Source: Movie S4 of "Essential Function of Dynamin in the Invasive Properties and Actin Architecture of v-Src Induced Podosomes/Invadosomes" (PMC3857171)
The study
The authors examine the role of the GTPase dynamin in invadosomes, actin-based adhesion structures that can assemble into rings (rosettes), using v-Src-transformed mouse embryonic fibroblasts with dynamin 1 and 2 knocked out (DKO-v-Src-MEFs) and re-expressed dynamin constructs.

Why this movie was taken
It tests acute, light-induced inactivation of dynamin. A living DKO-v-Src-MEF with an invadosome ring expresses GFP-paxillin (marks adhesion structures, including invadosomes and focal adhesions) and dynamin 2 fused to KillerRed (Dyn2-KR), a red fluorescent photosensitizer that makes reactive oxygen species locally when illuminated. Imaging was paused for about 45 s of irradiation (mercury lamp, full power); the frame at which this happens is not stated. Layout, inferred from the frames: left, GFP-paxillin, and middle, Dyn2-KR, both in inverted grey (dark = signal); right, merge (paxillin green, Dyn2-KR red). The middle panel is blank in the last frame; whether red was still being recorded is not stated. Widefield, 63× objective, 0.066 Hz (about 15 s per frame); no printed clock or scale bar.

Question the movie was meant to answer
Do paxillin-labelled adhesion structures change after irradiation of Dyn2-KR and, if so, which ones, how and when?

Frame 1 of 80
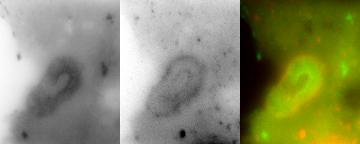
This v-Src-transformed fibroblast has built an invadosome rosette on its ventral surface, close to the cell margin. In such cells, Src-driven phosphorylation promotes assembly of short-lived actin-rich units, which adhere to the matrix and help degrade it. Rosettes generally persist and expand by adding units at the outer edge while older ones disassemble inside, so a stable-looking ring depends on constant turnover. Paxillin, an adhesion scaffold, takes part in that turnover.

Here GFP-paxillin forms a broad, elongated, hook-like band around a paxillin-poor centre. Dyn2-KR is enriched in a thinner rim along the band's outer contour, with weaker signal within, so the two proteins overlap only partly; the rim is probably where new invadosomes are forming. Separate compact paxillin patches near the margin and beside the rosette are probably focal adhesions, and most show no obvious Dyn2-KR enrichment. Scattered Dyn2-KR puncta may be endocytic sites or vesicles.

Because endogenous dynamins 1 and 2 are absent, Dyn2-KR should supply most dynamin function. Illumination should make KillerRed damage it locally, testing whether an already assembled rosette needs dynamin continuously, with focal adhesions as an internal comparison. The rosette is intact now, consistent with the pre-irradiation state, though one frame cannot show its turnover.

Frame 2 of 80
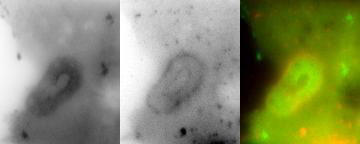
The rosette stays assembled over this roughly 15 s step, with no sign that its adhesion machinery is failing. Paxillin keeps the same thick hook around a poor centre. The centre looks slightly more compact, which could reflect invadosome units being exchanged along the inner edge, but the difference is too small to call remodelling. The neighbouring paxillin patches, probably focal adhesions, also hold their places.

Dyn2-KR still outlines the rosette. Its rim appears to move slightly, but a large Dyn2-KR spot well away from the rosette shifts the same way while paxillin does not, so this is probably channel misalignment rather than outward growth. Some small Dyn2-KR puncta change in strength or position, as expected if they are short-lived endocytic sites or moving vesicles, though focus could contribute. The persisting Dyn2-KR signal gives no evidence of strong irradiation yet, so this step serves as a provisional baseline.

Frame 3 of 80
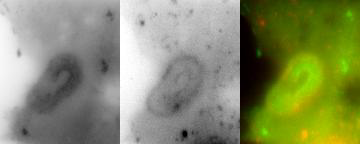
The rosette keeps its adhesion scaffold and its dynamin rim for another 15 s or so, with no sign of collapse. Paxillin still forms the thick hook, but its paxillin-poor centre now reads as a narrower slit running toward the rosette's lower end, and it contrasts slightly less with the band around it. This continues the slight compaction noted last time. Exchange of invadosome units along the inner edge, or paxillin spreading into the centre, could explain it, though two steps are few. The neighbouring adhesion patches shift together with the rosette in the paxillin channel, so neither has migrated.

Dyn2-KR still lines the outer contour, with a compact concentration on the rosette's lower flank, where dynamin may be locally clustered on membrane or actin. The small puncta elsewhere rearrange, and one near the upper cell margin is now more prominent, which fits moving or short-lived endocytic carriers. Dyn2-KR remains clearly fluorescent, so nothing here indicates that the irradiation has happened yet.

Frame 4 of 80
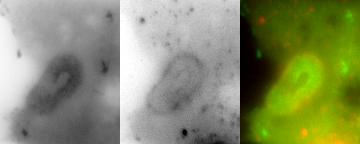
The rosette keeps its paxillin scaffold while dynamin redistributes on and around it, so the faster exchange seen here is in dynamin-rich membrane or actin sites rather than in the adhesion structure as a whole. The compact Dyn2-KR cluster on the rosette's lower flank weakens within about 15 s and now reads as two fainter patches. Dynamin may have dispersed there, as when an endocytic site finishes or a local actin-associated cluster turns over, though a small focus change could also soften it. Elsewhere in the cell some puncta fade while others sharpen, so there is local exchange on top of a slow dimming of the whole Dyn2-KR signal, which is probably bleaching by the imaging light.

Dyn2-KR still traces the outer rim, faintly. Paxillin keeps its hook, but the central slit is again a little shorter and smaller. Its shrinkage since the first frame is small but has gone one way, so the ring may already be slowly filling in. The separate adhesion patches stay in place and as sharp as before, so defocus explains this poorly. Nothing yet suggests that irradiation has occurred.

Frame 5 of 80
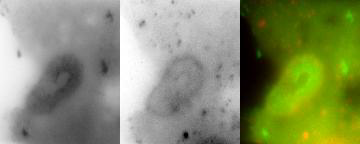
The rosette's paxillin scaffold holds while dynamin at small sites around it keeps rearranging within about 15 s. Away from the rosette, several Dyn2-KR puncta on its inner-cell side and below it become more compact and distinct. The prominent punctum near the upper cell margin now looks like an elongated or double spot. Dynamin is probably being recruited to and released from short-lived endocytic sites, or carried on moving vesicles. Because several puncta sharpen together, a slight focus change may account for part of this, and the doublet alone cannot show that a carrier divided.

On the rosette's lower flank, one of the two dynamin patches remains as a diffuse concentration while its neighbour blends into the band, so dynamin is still enriched there rather than lost. The outer rim also persists. Paxillin keeps its hook and central slit, and the separate adhesion patches stay in place, so this still reads as baseline behaviour, with no sign of dynamin inactivation.

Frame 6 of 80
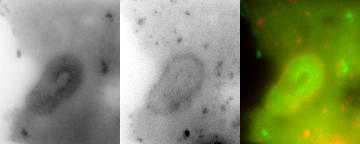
The rosette stays assembled while dynamin keeps redistributing around it on the scale of one 15 s step. On its lower flank, Dyn2-KR remains enriched but its compact core has softened into a broader patch, as if the local cluster were partly dispersing; focus could blur it too. The outer rim persists, and its slight displacement is shared by distant puncta, so it does not show the rosette growing.

Toward the upper cell margin, some Dyn2-KR puncta fade while others appear or strengthen, and two spots beside the rosette now look joined into one elongated structure. Endocytic sites forming and ending, or vesicles moving, probably explain this, but the interval is too long to track individual carriers.

Paxillin keeps its hook, but the centre does not reopen: it is slightly smaller and less clear of paxillin, which continues the slow filling of the earlier steps. The separate adhesion patches stay put. Dyn2-KR is still fluorescent, with no sign of inactivation.

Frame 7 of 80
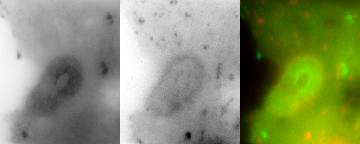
The rosette's adhesion scaffold again outlasts the dynamin sites around it, so dynamin is still cycling on and off membranes or moving with them. Beside the rosette, the two Dyn2-KR spots that looked joined now form a narrower, more continuous streak, next to one of the probable focal adhesions. This could be a tubular carrier, several endocytic sites in a row, or a vesicle moving during the exposure. In other cells dynamin helps disassemble focal adhesions (PMC3409539), but this paxillin patch is not visibly shrinking, so that link is only a guess.

Farther down, faint puncta also line up into short streaks while a compact neighbour weakens. Dynamin remains as a soft patch on the rosette's lower flank and as a faint outer rim.

The scaffold itself is not quite steady. Since the first frame the paxillin-poor centre has shrunk from a long slit to a small oval, by roughly a sixth in area, and the lower lobe stands out less from the cytoplasm. The focal adhesions keep their contrast, so the rosette was probably already remodelling, or beginning to weaken, before irradiation. Whether this is spontaneous, or the imaging light already excites some KillerRed, cannot be told.

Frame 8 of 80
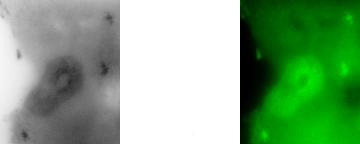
Dyn2-KR fluorescence disappears from the rosette rim, the lower-flank patch and the puncta together, so the irradiation almost certainly fell between these frames. Such simultaneous loss does not look like dynamin dispersing or vesicles leaving. A barely detectable remnant stays at the formerly brightest Dyn2-KR spot, so the channel was still being recorded and the fluorophore was bleached. KillerRed bleaches as it generates reactive oxygen species, which should damage the dynamin fused to it, but lost fluorescence alone does not prove lost GTPase function.

The rosette has not collapsed: paxillin still surrounds the small paxillin-poor centre and extends into the lower lobe. The band and lobe are slightly less contrasted and the centre a little fuller. That is a modest step in the direction already seen before irradiation, and with the pause this interval probably lasts about a minute rather than 15 s, so it is not yet a separate response. The neighbouring focal adhesions keep their contrast, so paxillin has not been stripped from adhesions generally. Any added effect on the rosette probably needs time, as existing invadosomes disassemble without normal replacement.

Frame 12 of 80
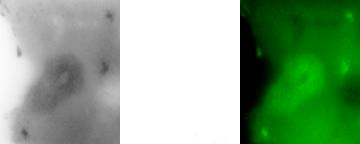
The rosette is still assembled about a minute after the presumed irradiation, but it is loosening gradually. The lower lobe stands out a little less from the cytoplasm at each step, the thick band loses some of its excess, and the paxillin-poor centre keeps narrowing. If damaged dynamin no longer supports renewal, paxillin would leave ageing invadosomes faster than new units recruit it. The decline is no faster than the one already under way before irradiation, however, so this minute alone does not show that inactivation caused it.

The abrupt paling in the last 15 s is a different matter. Rosette, cytoplasm and focal adhesions all dim together, so it probably comes from the lamp, focus or bleaching rather than from paxillin release. Measured against the cytoplasm, the focal adhesions have not weakened, a first hint that the rosette is the more sensitive structure. Its outline moves only with them, so it has neither shrunk nor migrated. Dyn2-KR signal shows no recovery at the rosette.

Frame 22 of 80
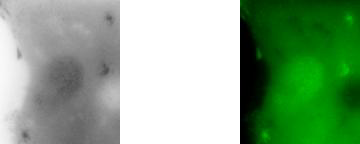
The rosette is now losing its ring organisation, most clearly 2 to 3.5 minutes after the presumed irradiation, while the focal adhesions persist. The paxillin-poor centre narrows first and is filled with diffuse, grainy signal about halfway through the interval. The lower lobe fades throughout, until only a faint trace extends toward the cell margin. The upper band loses little paxillin and becomes a rounded, soft-edged patch, so at this stage a ring is turning into a disc more than vanishing.

This loss is uneven, and the compact adhesion patches at the margin stay distinct, so bleaching or defocus alone cannot easily explain it. Paxillin is probably leaving invadosomes that are no longer being replaced, as expected if rosettes need active dynamin continuously, while the filled centre could reflect units scattering inward. The loss continues a slower decline that was visible before irradiation, so a rosette already ageing, or general light damage, remains possible.

The cell margin changes too. The dim pocket beside the upper rosette fills with cytoplasm and its edge sharpens into a smooth concave arc between the two margin adhesions, so the cell edge is reshaped as the ring loses order.

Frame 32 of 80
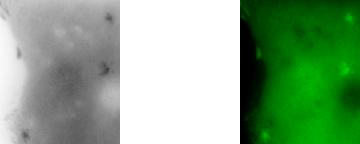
The rosette is nearly gone about 6 minutes after the presumed irradiation, while the focal adhesions survive. The last trace of the lower lobe disappears early in the interval. The remaining patch keeps its paxillin and grainy texture for another minute or so, then narrows, mainly from the cell-margin side, and fades until it is only a soft swell of paxillin above the cytoplasm. Such piecemeal loss, without outward movement, fits ageing invadosomes releasing paxillin and not being replaced, rather than the ring expanding or migrating away.

The compact focal adhesions at the margin and beside the former rosette stay sharp in the same focal plane, which strengthens the case that rosettes are selectively sensitive. In the study's companion movies S5 to S7, rosettes still stand well past this time after irradiation of untargeted KillerRed, of Dyn2-pTRFP, or of Dyn2-KR in the SKO cells, which presumably keep some endogenous dynamin. Light alone is therefore an unlikely cause, though each control shows a single cell.

Above the rosette, rounded paxillin-poor spots become clearer and shift between frames. They are probably vacuoles or large endosomes displacing cytoplasm; whether dynamin damage enlarges them is only a guess.

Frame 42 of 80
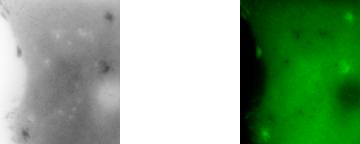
The rosette has finished disassembling and the cell has not rebuilt one about 8.5 minutes after the presumed irradiation. Its last soft paxillin swell keeps a faint grain for roughly the first minute, then flattens into the broad cytoplasmic signal, with no band, rim or clustered units left. This remaining brightness probably reflects soluble paxillin in thicker cytoplasm more than adhesion. The slow tail, after faster loss of ring order, fits a few leftover invadosomes ending without replacement.

The focal adhesions at the margin and beside the former rosette hold their places. The inner one looks slightly softer, but not clearly more than focus fluctuation, so the selectivity persists.

The small paxillin-poor spots above and below the former rosette keep shifting, appearing and fading, as expected of vesicles or vacuoles moving through the focal plane. Continued motion and a steady cell margin argue against gross phototoxic collapse, though not against subtler light damage.

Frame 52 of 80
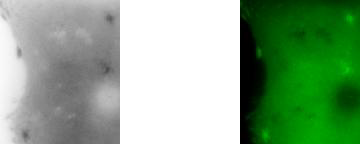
The cell still has not rebuilt its rosette about 11 minutes after the presumed irradiation. Paxillin at the former site stays diffuse, with no new clusters or band, so recovery has not begun on this timescale.

The inner adhesion patch beside that site is now weakening. It loses breadth and contrast gradually, leaving a smaller, fragmented core, while the patches at the margin and toward the upper interior stay compact. This probably reflects slow local disassembly and suggests that the softening noted earlier had begun to be real. Focal adhesions normally turn over, and in other cells dynamin promotes their disassembly, so this one loss need not follow from dynamin damage. Most adhesions still outlast the rosette, so the selectivity holds.

Above the former rosette, the paxillin-poor spots gather into two broader, grainy clusters that keep changing shape. They are probably vesicles or vacuoles accumulating; impaired membrane fission could contribute, but that is a guess. The cell margin remains steady.

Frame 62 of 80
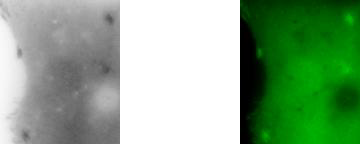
The cell still has not rebuilt its rosette about 13.5 minutes after the presumed irradiation, so the loss outlasts the rosette's own disassembly by several minutes. Paxillin at the former site remains a broad, slightly uneven swell with no rim or clustered units, probably soluble protein in thicker cytoplasm. The lack of recovery fits lasting dynamin damage, though lasting light damage to other components would look similar.

The inner adhesion's decline has slowed: its small core brightens and softens from frame to frame but stays in place, so it is not following the rosette's path to complete loss over this interval. The margin and upper-interior adhesions hold, preserving the selectivity.

The two groups of paxillin-poor spots reshape, the one nearer the cell margin rounding up before both fade late on, while small spots appear elsewhere. This weakens the earlier idea of steady vesicle accumulation; the vesicles or vacuoles more likely disperse or leave focus, showing that intracellular movement continues.

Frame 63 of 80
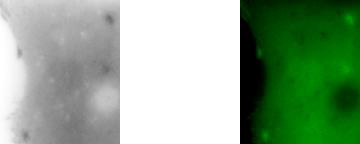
The cell makes no visible attempt to rebuild the rosette in this 15 s step; its vesicular compartment is the part that changes. Around and above the former site, small paxillin-poor spots rearrange. The streaked ones between the site and the inner adhesion fade or shift, while others appear toward the margin, and two compact ones sharpen in the upper cytoplasm where the earlier groups had faded. Vesicles or vacuoles moving through the focal plane probably explain this, so that fading was probably not lasting loss.

GFP-paxillin dims together in cytoplasm and adhesions, too evenly and abruptly for local release, so lamp output, bleaching or focus is more likely. The inner adhesion looks softer but keeps its small core, within its earlier flicker, and the margin and upper-interior adhesions stay in place. Selective loss of the rosette therefore still holds, and the moving vesicles show that the cell remains active.

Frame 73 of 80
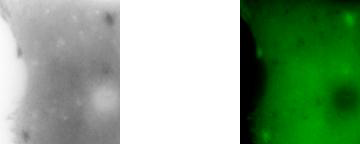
The cell still has no rosette about 16 minutes after the presumed irradiation. Paxillin at the former site stays broad and diffuse, without a rim or clustered units, so renewed assembly has not become visible while the margin and upper-interior adhesions persist. This extends the selective loss.

The inner adhesion is again less stable than its neighbours. Its core fades early in the interval and ends as a faint, soft trace, with less than half of the contrast over the cytoplasm that it had at the start of the movie. The decline now exceeds its frame-to-frame flicker, so slow disassembly is probably continuing.

The vesicular compartment stays active: paxillin-poor spots gather in the upper cytoplasm, sharpen around the middle of the interval, then partly fade and rearrange, while a cluster below the former rosette comes and goes. Vesicles or vacuoles crossing the focal plane probably explain this. The large paxillin-poor body next to the inner adhesion, perhaps a vacuole, keeps its size, giving no sign of progressive swelling.

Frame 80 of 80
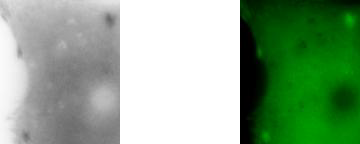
The cell ends the movie with no rosette, about 18 minutes after the presumed irradiation, and paxillin at the former site is still diffuse. The margin and upper-interior focal adhesions remain distinct and in place. The inner adhesion keeps weakening and is now barely above the cytoplasm, so it is a real, slow exception.

The vesicular compartment keeps rearranging. One group of paxillin-poor spots in the upper cytoplasm holds its position while its spots regroup. A second group beside it becomes distinct midway and fades at the end, and the spots below the former rosette also weaken. These are probably vesicles or vacuoles moving through focus, and the large paxillin-poor body shows no swelling.

Overall, the rosette lost its order within minutes of irradiation and did not return, while most focal adhesions survived. That fits a continuous need for dynamin in rosette renewal. Because the ring had begun to fill in before irradiation, this movie alone cannot exclude spontaneous or light-induced disassembly; irradiated rosettes in the companion control movies S5 to S7 persisted, which favours dynamin.

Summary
An invadosome rosette is an adhesive, actin-based structure maintained by continual replacement of short-lived units, with new ones assembling at the outer rim and older ones disassembling inside (PMC4382279). This cell lacks endogenous dynamins 1 and 2, so Dyn2-KR probably supplied most of its dynamin function. For the first 1.5 min (frames 1–7) the paxillin hook stayed assembled, Dyn2-KR outlined it and dynamin puncta rearranged, but the paxillin-poor centre was already slowly shrinking and the lower lobe fading. Dyn2-KR fluorescence vanished almost everywhere at frame 8, so irradiation probably fell just before it. The times below are counted from there, and start and spacing are approximate.

The rosette stayed recognisable for about a minute. By 3.5 min its centre had filled and its lower lobe had nearly faded, leaving a paxillin disc. By 6 min only a soft swell remained, and by 8.5 min the rosette was gone. It did not return by 18 min. Focal adhesions at the margin and in the upper interior persisted, while the inner one weakened to a faint trace. Probably, ageing invadosomes released paxillin without being replaced.

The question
Yes: paxillin-labelled structures changed, and the rosette changed most. It was assembled in frames 1–7, still present in frame 12, disorganised by frame 22, nearly gone by frame 32 and absent from frame 42 to 80. Most focal adhesions persisted in the same frames, so bleaching or defocus alone cannot explain the loss. The sudden dimming at frames 12 and 63 affected the whole field and is not part of the response. The inner adhesion, weaker by frame 52, is an exception.

The movie answers which and how for this cell. When the response began is less certain, because the ring was already filling in before irradiation and did not clearly speed up straight after it; what followed was complete loss without recovery. The cause is only partly answered here. In the companion movies, rosettes persisted to the end, at least 15 min after irradiation of untargeted KillerRed (S5), Dyn2-pTRFP (S6) or Dyn2-KR in the SKO cells (S7), which presumably keep some dynamin. In S8, a rosette with added Dyn2-GFP shrank but persisted. This favours dynamin inactivation over general light damage, but each is one cell.

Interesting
Before irradiation, Dyn2-KR formed a thin rim outside the paxillin crest (frames 1 and 5). It lies outside on opposite sides of the ring, so channel misalignment cannot account for it. Dyn2-pTRFP also extends beyond the paxillin crest in movie S9. Dynamin may act where new units assemble, but that role is a guess. Registered TIRF imaging with an actin marker in an expanding rosette would test this.

The rosette weakened before the bleaching pulse (frames 1 and 7), while Dyn2-KR dimmed by about a tenth. Imaging light may already have excited some KillerRed, or the ring may have been ageing. My confidence in the trend is moderate and in either cause low. A longer baseline recorded with and without red excitation would separate them.

The inner focal adhesion decayed while its neighbours held (frames 52 and 80). Since dynamin promotes focal adhesion disassembly in other cells (PMC3409539), its loss might be expected to stabilise adhesions. This one could be ordinary turnover or depend on the nearby rosette. I am fairly sure it weakened, but not why. Adhesion lifetimes near and far from rosettes, with and without irradiation, would help.

The cell margin beside the former rosette, diffuse in frame 1, became a sharper concave arc between two lasting adhesions, mostly while the ring dispersed (frames 12 to 22). Cytoplasm filled the pocket beside the upper rosette, and contractile actin may have replaced the rosette there. My confidence in that cause is low, because focus could contribute. Imaging actin and myosin II, and inhibiting myosin, would test it.

